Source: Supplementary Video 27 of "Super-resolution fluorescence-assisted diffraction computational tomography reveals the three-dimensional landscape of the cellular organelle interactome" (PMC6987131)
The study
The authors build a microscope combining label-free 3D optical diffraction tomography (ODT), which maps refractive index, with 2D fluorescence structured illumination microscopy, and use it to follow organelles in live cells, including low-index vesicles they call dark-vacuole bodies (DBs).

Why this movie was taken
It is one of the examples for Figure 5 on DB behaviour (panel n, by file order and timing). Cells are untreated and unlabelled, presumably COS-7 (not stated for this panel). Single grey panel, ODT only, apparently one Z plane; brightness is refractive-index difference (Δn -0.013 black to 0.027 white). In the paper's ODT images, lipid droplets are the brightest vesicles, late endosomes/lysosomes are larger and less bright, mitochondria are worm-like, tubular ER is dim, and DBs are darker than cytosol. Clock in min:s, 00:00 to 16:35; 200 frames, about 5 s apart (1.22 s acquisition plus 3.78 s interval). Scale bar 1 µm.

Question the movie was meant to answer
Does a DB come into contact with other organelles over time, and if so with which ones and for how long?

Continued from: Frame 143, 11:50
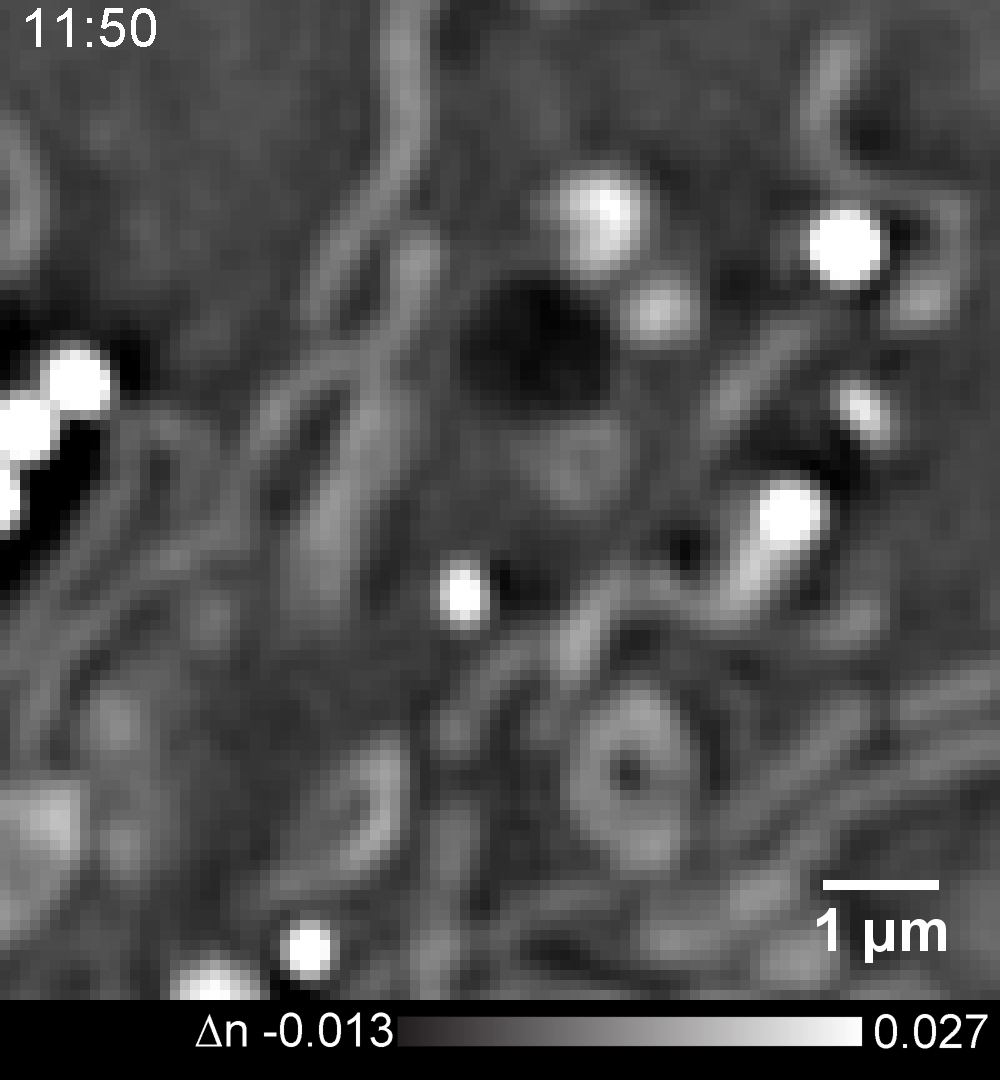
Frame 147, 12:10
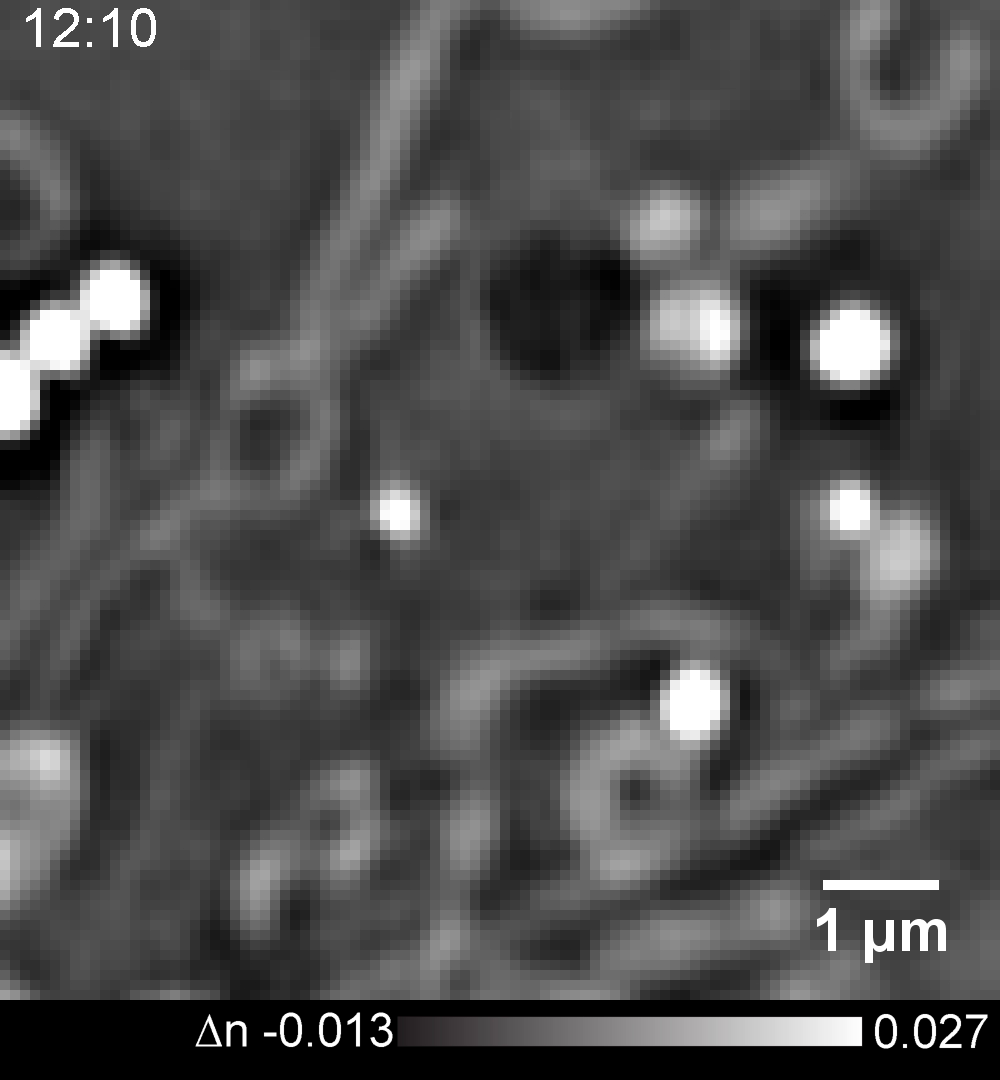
The DB keeps lysosome-like bodies at its rim while they rearrange around it. It stays nearly still until 12:05, then shifts about 0.3 µm up and right. The dense upper-right body, which slides about 30° toward the top by 11:55, then holds 1.1–1.2 µm from the DB's centre and follows that shift. This favours a loose tether, though shared drag remains possible.

The unevenly dense body leaves the top by 11:55, when a similar one appears at the lower left. By 12:00 there are two bodies below, which close in under the DB by 12:05. At 12:10 only an unevenly dense body is left, pressed against the right side. One organelle sweeping round the underside could explain this, but so could partner exchange.

The DB's underside tapers at 12:00–12:05, then rounds up, suggesting brief pulling or squeezing, or overlap with its neighbours' diffraction. Fusion remains unsupported.

Droplets stay away; one leaves a rod-like body and reaches a ring-shaped, probably mitochondrial, structure by 12:10.

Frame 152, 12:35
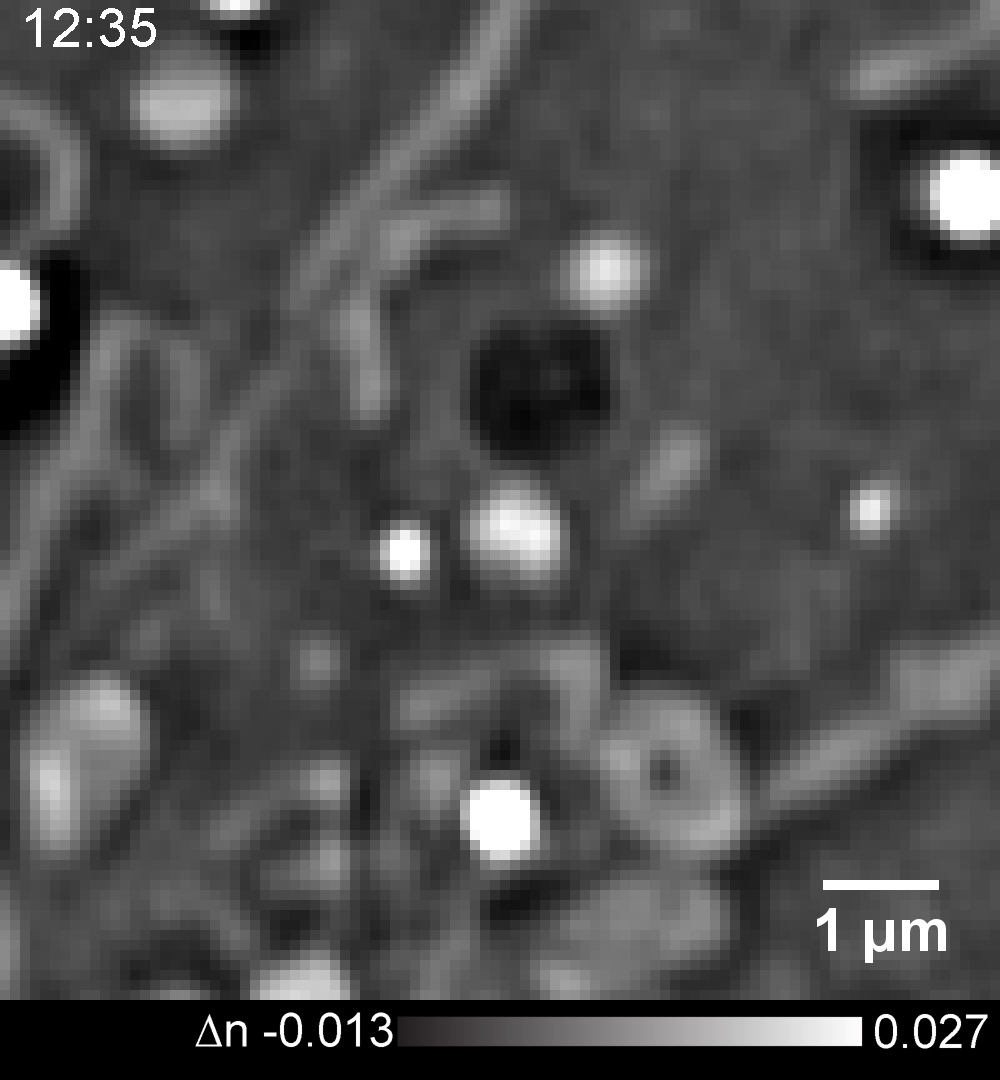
The DB keeps two lysosome-like partners through a change of direction, strengthening the case for loose, mobile tethers, although shared drag remains possible. It drifts about 0.4 µm right by 12:20, then travels about 1 µm down and left by 12:35. The upper body stays 1.1–1.2 µm from its centre throughout, sliding down to its right side by 12:20 and back toward the top by 12:35. The unevenly dense body holds 1.1–1.3 µm, then appears below the DB within the last 5 s; it probably swung round, though a replacement is possible. The two blur together at 12:30 but are separate by 12:35, so fusion between them is unsupported.

The DB keeps its size, and droplets still do not touch it. The small left-hand one stays roughly 0.8–1 µm from its rim. Another crosses over or under the ring-shaped mitochondrion at 12:15–12:20, then leaves it, suggesting a passing encounter. The upper-left mitochondrial loop opens into separate strands.

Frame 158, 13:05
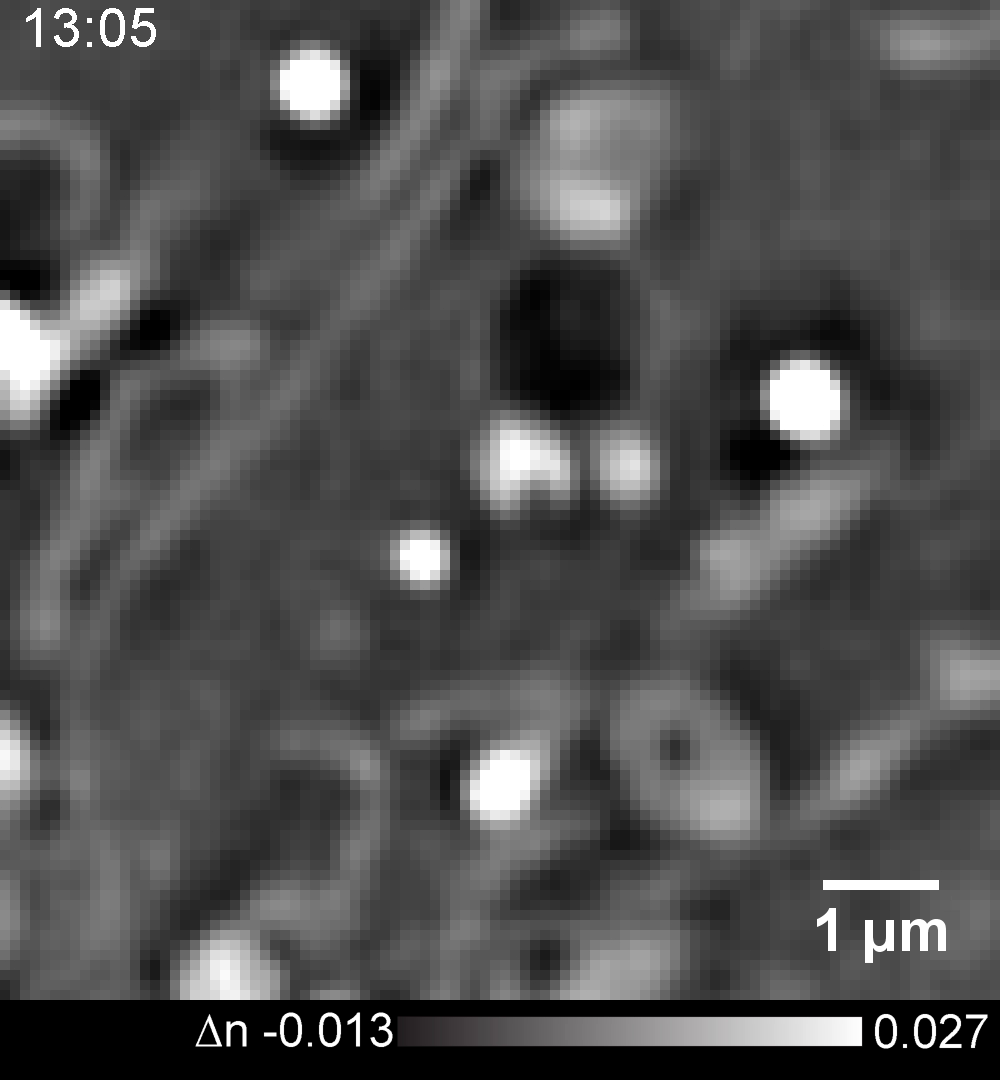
The DB gains a third lysosome-like neighbour by directed delivery while its two existing partners persist. A large, unevenly dense body, elongating at the lower left by 12:55, is probably the one that appears at the DB's upper left by 13:00 and above it at 13:05. It covers about 3 µm and then 2 µm in successive 5 s steps, along the line of the mitochondrial strands, suiting motor transport on shared microtubules. It ends against or very near the DB's top.

The DB drifts about 0.6 µm upward after 12:45, then rests. The lower body remains 1.1–1.4 µm from its centre while swinging right and back; its dense arch and paler notch suggest uneven content. The upper body slides toward the right by 13:00, then a similar one appears at the lower right, either rolled round or replaced. Loose, mobile tethers remain likelier than fixed junctions.

A large droplet approaches about 2.3 µm after 12:55, but stops roughly 1 µm from the rim. Fusion remains unsupported.

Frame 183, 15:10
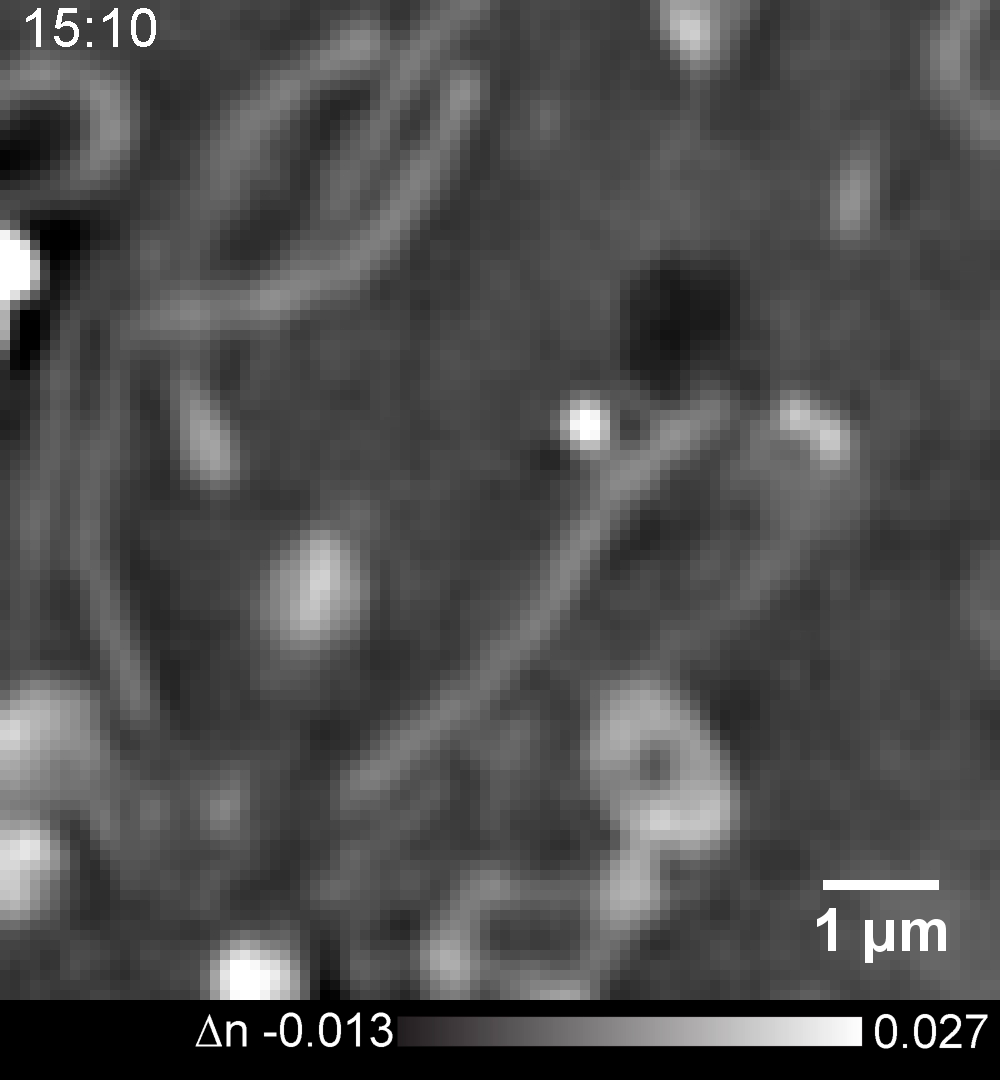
The DB sheds its lysosome-like company, then travels with a lipid droplet at its rim. By 13:25 gaps of a few tenths of a micron separate it from the bodies around it, and at 13:45 none is near in this plane. The associations from 12:10 to 13:05 were therefore reversible, weakening the case for durable tethers.

The DB then shuttles about 3 µm down and left by 14:10, close to mitochondria, and about 2 µm back by 14:30, suiting motor pulling or bulk drag. Lysosome-like bodies brush past it at 14:15–14:20. A small lipid droplet meets its upper left at 14:20 and stays 0.8–1.0 µm from its centre in every view to 15:05, about 45 s. Between 14:20 and 14:45 the droplet travels about 1.3 µm with the DB, while the nearby ring-shaped body moves little, and it slides down toward the lower left. This is the strongest droplet association so far and would suit a loose, mobile tether, though local drag remains possible. By 15:10 a gap of about 0.3 µm has opened.

A mitochondrion lengthens or slides about 1.6 µm after 14:50, bringing its tip almost to the DB's underside. The DB pales on its way out and darkens again when it swings back at 14:10, so movement relative to the imaging plane is likely; fusion remains unsupported.

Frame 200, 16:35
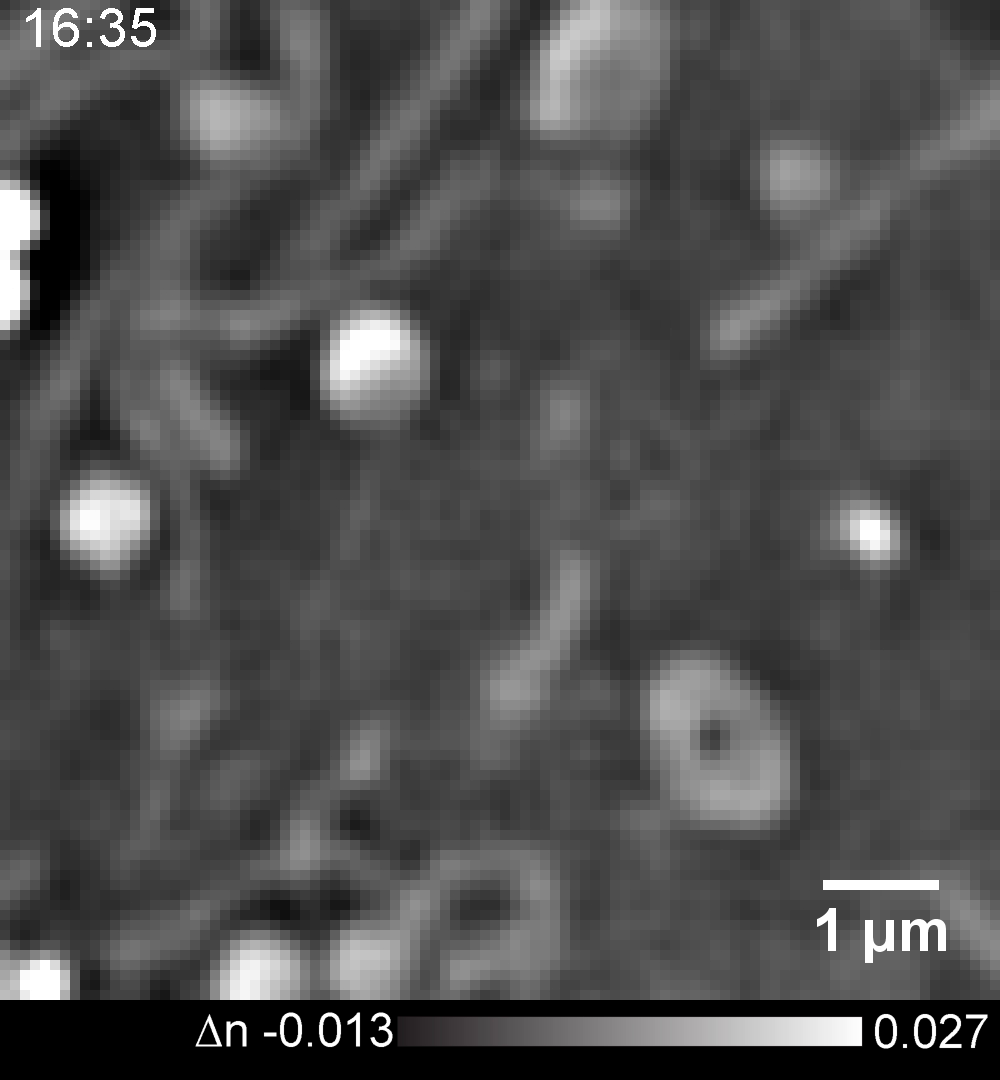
The DB leaves this patch of cytoplasm with a mitochondrion close alongside, while the lipid droplet drops out of its company. The DB stays nearly still until 15:25, when a small dense body lies near its left rim, then travels about 2 µm up and right by 16:05. Moderately dense bodies come close to its right side repeatedly between 15:15 and 15:50, perhaps lysosome-like, so its company changes again as it goes. It continues to the corner of the view, where it is last glimpsed at 16:25, and is gone by 16:35.

The mitochondrion slides lengthwise the same way, running along or within a few tenths of a micron of the DB's underside in each view from 15:50 to 16:10; its rear end advances most after 16:05. Shared microtubule tracks or drag could explain this as well as a tether. The droplet holds a gap of about 0.3 µm until 15:25, meets the mitochondrial tip by about 15:35, and by then stands more than 1 µm from the DB's rim.

Over the whole movie, the DB repeatedly meets lysosome-like bodies, once for about 115 s. Mitochondria stay alongside for shifting intervals of up to a minute or more, and a droplet keeps company twice for about 40–45 s. All these associations were reversible in this plane, with no sign of fusion.

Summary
In this patch of cytoplasm, the dark-vacuole body (DB), mitochondria, lysosome-like bodies and lipid droplets move in crowded space, meeting and parting within seconds to minutes. The DB is probably a watery, solute-poor vesicle. It shuttles in stops, jumps and reversals (for example, about 2 µm within 15 s after 03:00), suiting motor pulling or cytoskeletal drag. Between 00:00 and 11:50 it shifts a net distance of about 4.7 µm, and it leaves through the corner of the view after 16:25.

Lysosome-like bodies are its commonest company: one stays with it from 02:55 to 04:50, and several gather from 09:55 to 13:20, before all are gone by 13:45. Mitochondria lie along its left side for much of 05:10–07:30 and again at 07:55–08:55, and one accompanies its exit. A small lipid droplet first touches or nearly touches it at 09:05, accompanies it from 09:45 to 10:25, and one does so again from 14:20 to 15:05. The DB stays round, with no sign of fusion, but its profile gradually pales and narrows from about 1.4 to roughly 1.1 µm.

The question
The movie answers yes for apparent contact, but not for tethering. The longest clear lysosome-like contact lasts about 115 s (02:55–04:50); two others last about 85 s (09:55–11:20) and 90 s (11:30–13:00). The best evidence of a physical link is the first partner travelling with the DB at 03:10–03:20, while close neighbours move much less, and again at 04:05–04:25. Droplet association lasts about 40 s, then 45 s with about 1.3 µm of shared travel, possibly across a narrow gap. Mitochondrial apposition lasts up to a minute or more, but one strand cannot always be followed.

The frames at 05:10, 09:15 and 11:50 show these neighbours close by. True tethering remains unproved: one plane, limited resolution and 5 s sampling cannot exclude vertical gaps, swapped partners or shared drag. Organelle identities rest on index and shape, and dim ER contacts could not be judged.

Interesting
Lysosome-like neighbours appear to slide around the DB without leaving its rim, by nearly 50° between 03:40 and 04:05 and about 60° by 11:50. This could mean mobile tethers, or shared tracks or crowding. I am moderately confident in the sliding and unsure of the cause. Faster 3D imaging with LAMP1 and DB membrane markers, plus nocodazole and candidate tether knockdown, would test it.

The DB pales and narrows from about 04:30 onward while mitochondria and droplets keep their contrast. It is palest far along its outward route and darkens when it swings back at 14:10. It may move vertically relative to the plane, or its content may change. I am confident of the paling and favour the vertical explanation. Full 3D stacks measuring its volume and index would decide.

Lipid droplets meet, pivot and separate without visible coalescence (paired from 04:20, apart by 05:25). Their surface coats may resist merging. I am fairly confident of the separation, though some meetings may be vertical overlap. Droplet dye, a perilipin marker and perilipin depletion would test this.

Ring-shaped bodies recur and persist near the DB's route (11:50, 16:35), and one ring seems to open by 04:05 and close again by 04:25. They may be curled or doughnut-shaped mitochondria, a form linked to stress in hypoxic gastric epithelial cells [PMC12377718], although some could be hollow lysosome-like bodies. I am unsure. A mitochondrial matrix marker, a membrane-potential dye and varied light dose would distinguish these.

